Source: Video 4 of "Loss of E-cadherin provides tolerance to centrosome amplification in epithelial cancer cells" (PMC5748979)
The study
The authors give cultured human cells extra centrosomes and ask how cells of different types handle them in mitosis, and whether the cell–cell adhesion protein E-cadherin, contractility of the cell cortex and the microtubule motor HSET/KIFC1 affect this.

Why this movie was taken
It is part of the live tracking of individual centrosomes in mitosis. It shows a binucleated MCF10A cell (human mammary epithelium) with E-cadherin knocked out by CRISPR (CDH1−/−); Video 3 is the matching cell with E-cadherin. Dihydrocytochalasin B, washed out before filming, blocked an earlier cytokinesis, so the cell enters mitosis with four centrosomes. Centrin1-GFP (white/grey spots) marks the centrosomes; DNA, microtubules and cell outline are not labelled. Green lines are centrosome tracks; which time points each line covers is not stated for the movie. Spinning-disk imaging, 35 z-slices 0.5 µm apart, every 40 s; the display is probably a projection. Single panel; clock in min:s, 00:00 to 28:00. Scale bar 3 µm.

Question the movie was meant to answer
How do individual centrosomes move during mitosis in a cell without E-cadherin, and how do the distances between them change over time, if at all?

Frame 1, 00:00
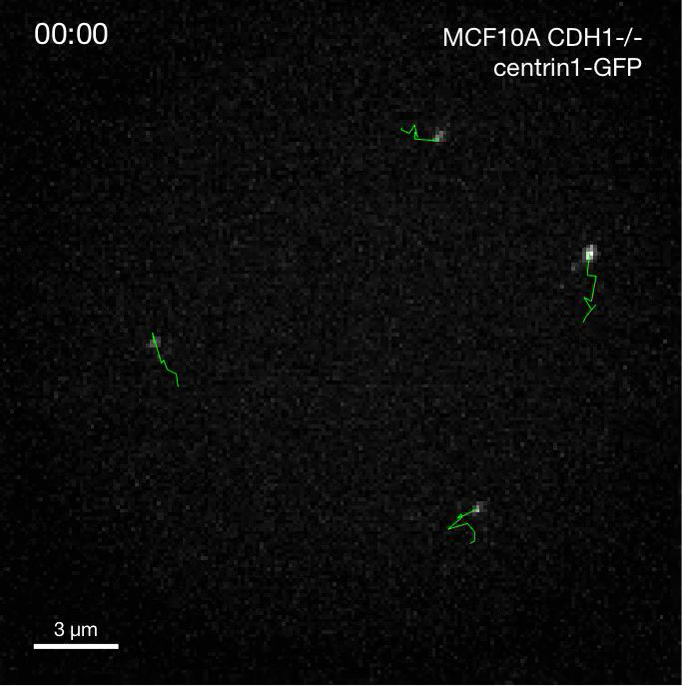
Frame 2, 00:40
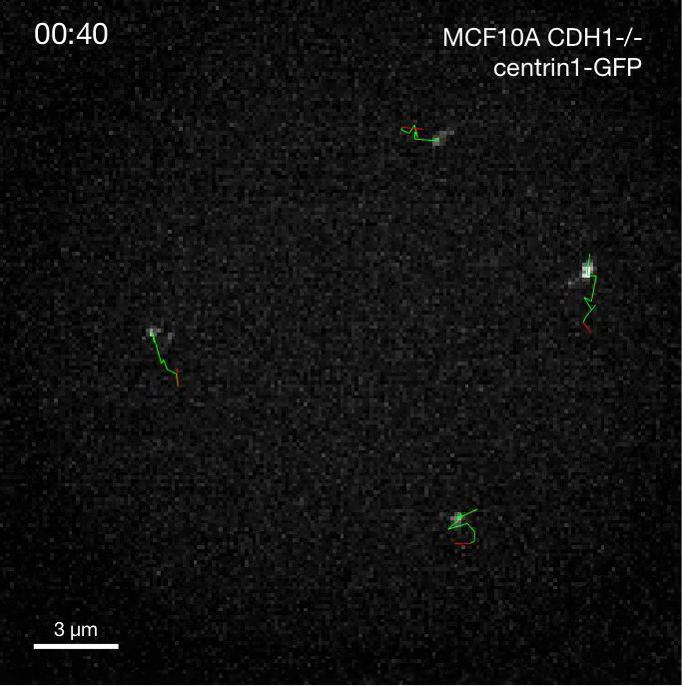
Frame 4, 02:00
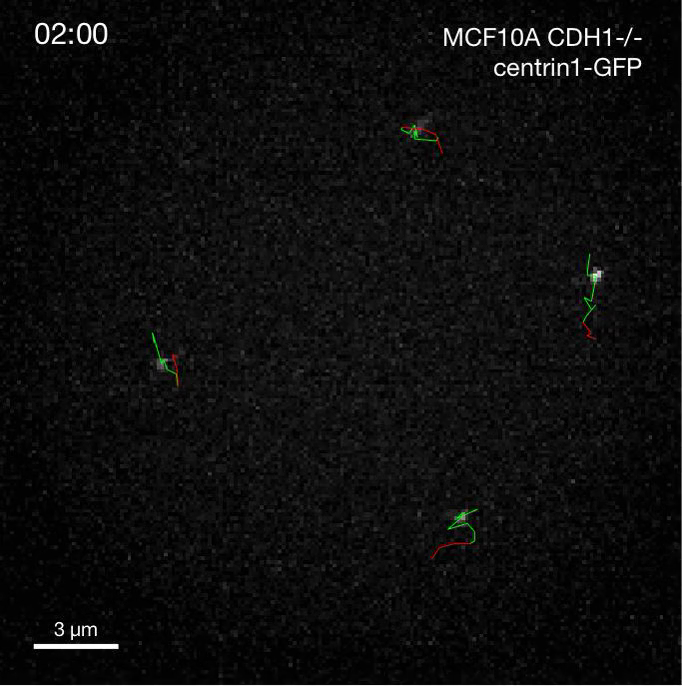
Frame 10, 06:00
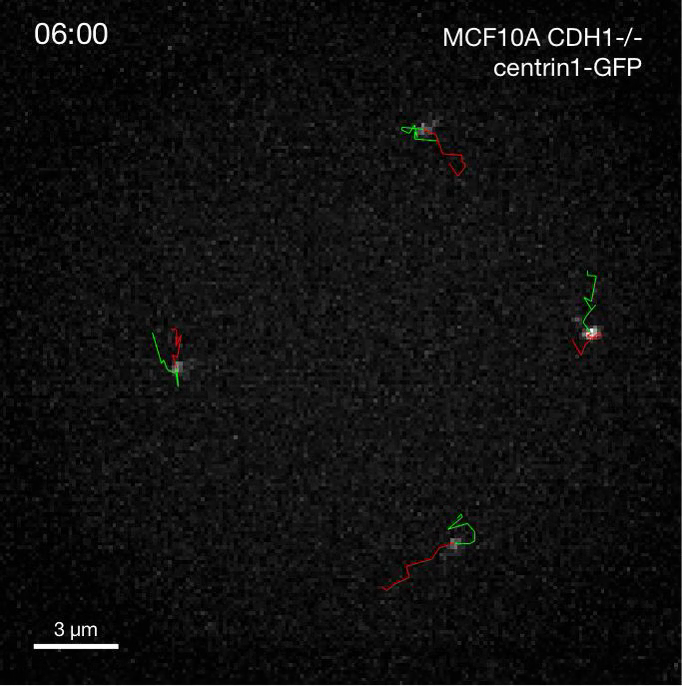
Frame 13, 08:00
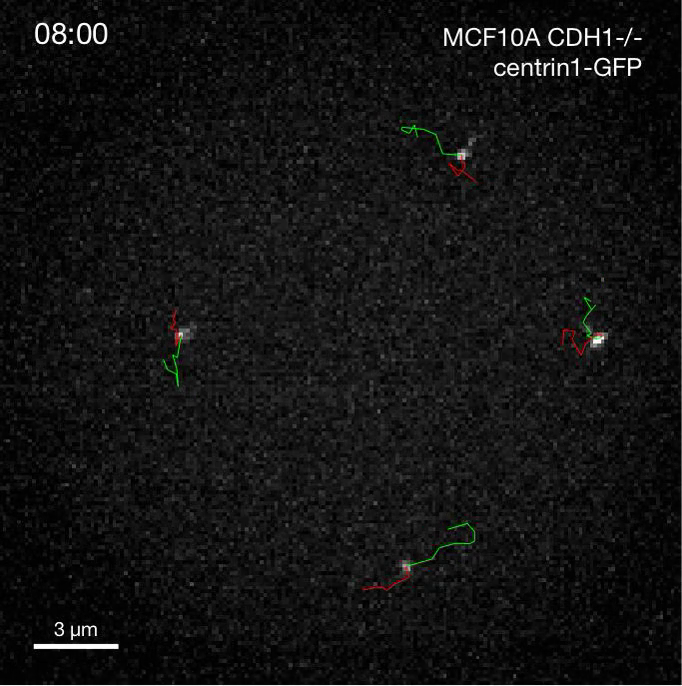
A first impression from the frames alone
The array makes a net turn in one sense, then rotation stops as pair closing takes over. Step by step the centrosomes look independent, but their net angles agree. From 00:00 to 13:20 all four advance the same way around the array centroid, by about 18° (upper), 13° (right), 18° (left) and 26° (lower), estimated from the sheets. The turn is staggered: right does most of its share before 06:00, the others mostly later. Angular spacings at 13:20 are within about 13° of those at the start, as though the array stretched and then recovered. After 13:20 left and lower advance only about 2–4°, while upper and right move oppositely. The notes treated circulation as brief episodes. Inference: slow turning of the spindle or cell with elastic coupling, followed by anchoring. Spindle rotation by cortical dynein is established in other cells.

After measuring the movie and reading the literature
Four spindle poles partly turn together
In one dividing human cell with four centrosomes, the set turned clockwise by about 20 degrees in 13 minutes and its members partly swung together from frame to frame, but a true stop of the turning could not be shown.

What could not be shown comes first. The first reader proposed that the four centrosomes turn together and that rotation then stops. In this one cell the net turn after 13:20 is indeed small, about 2 degrees, but the mean step does not differ significantly (p=0.23), no changepoint stands out (p=0.63), and the frame-to-frame rocking keeps its size (SD 2.3, then 2.2 degrees). Nor can this movie tell spindle turning from cell turning: nothing but centrosomes is labelled, the cell is nearly round, and z is missing.

The turn itself is there. By 13:20 the upper, right, left and lower centrosomes have advanced 17, 14, 19 and 25 degrees clockwise, with a best-fit rotation of 19.5 degrees. It is staggered, and about 14 degrees fall in under three minutes. Random signs on the observed steps give a net turn this large about 9% of the time, so wandering would do.

The steps are not independent, as the reader thought. Rigid rotation takes about 65% of centroid-free movement in the first half and 52-57% in the second, against 16% for independent steps. But coupling is partial. Predicting one centrosome from the other three improves on no movement by only about 4-22%. Over several steps the right centrosome does not follow the others, and rotation explains just 3-6% of displacement over the first six minutes.

In 3 of the 4 other movies measured, all four poles turn the same way over a long stretch, in either sense: Videos 2, 5 and 6, not Video 3. Shared steps, tested in three of them, are clear in Video 5, present only late in Video 3 and barely above chance in Video 6. In Video 5 the array turns 40 degrees while a dark cell feature keeps its angle, though that feature was measured in a fixed window. In Video 2 chromosomes and poles turn alike. Spindle turning is therefore the likely reading in Video 4, by inference; its cause is untested.

The passages and figures I opened (Figs 5, 6, S6) treat distances and static angles, not turning; Figs 1-4, 7 and S1-S5 stayed unopened. Spindle rotation in human epithelial cells is known: the nearest paper I opened summarises it, and the most relevant original was unavailable. What may be new is only a rough measure of shared rotation in four-pole arrays, from one cell per condition.

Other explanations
(1) Whole-cell turning: not excluded in Video 4, where the outline is near round (axis ratio 1.06-1.11); against it only Video 5. About 20%. (2) Four poles moving independently: equal net sense is weak evidence (18% by chance), but shared steps reject full independence (p<0.001). About 3%. (3) Directed turn then anchoring, as the first reader proposed: the net turn after 13:20 is near zero, but no test supports a stop. About 8%, as a form of spindle turning. (4) Artefact of imaging or tracking: stage drift does not rotate; independent localisation noise lowers coherence; no exact repeated frames. Out-of-plane tilt cannot be tested in a projection. About 7%. The remainder is unassigned.

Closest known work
Nearest paper that I opened on spindle turning: PMC6597755 (passages read). It states that imaging and modelling of spindle movements in human epithelial cultures showed that interphase shape biases spindle rotation. Same: spindles turn in human epithelial cells. Differs: no four-pole array in the passages read. It cites Corrigan 2013 (PMC3865054, spindle rotation versus orientation maintenance; tried, not available), Corrigan 2015 (PMC4601064, noisy spindle dynamics; not opened) and Zulkipli 2018 (PMC6122980, spindle rotation; not opened); these are known to me by title only. PMC5748979 (source, opened): same cells, pair distances only. PMC12121739 and PMC12193269 (opened by word search, no match). Left as possibly new: the measured share of rigid rotation in four-pole arrays; eight searches showed none, but the most relevant papers were not read.

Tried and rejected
A stop at 13:20: p=0.23, changepoint p=0.63, rocking unchanged. The random-phase null for net turn (p=0.0005-0.008) ignores shared step rotation; the sign-flip null gives p=0.087. Whole-cell turning from the outline: too round. Fixed handedness: Videos 4 and 2 clockwise, 5 and 6 counter-clockwise. Genotype rule for coherence: contradicted by Videos 5 and 6. Lost tracks in Video 3 after about frame 29 and in Video 5 before frame 27, and early misassigned spots in Video 2, were not used.

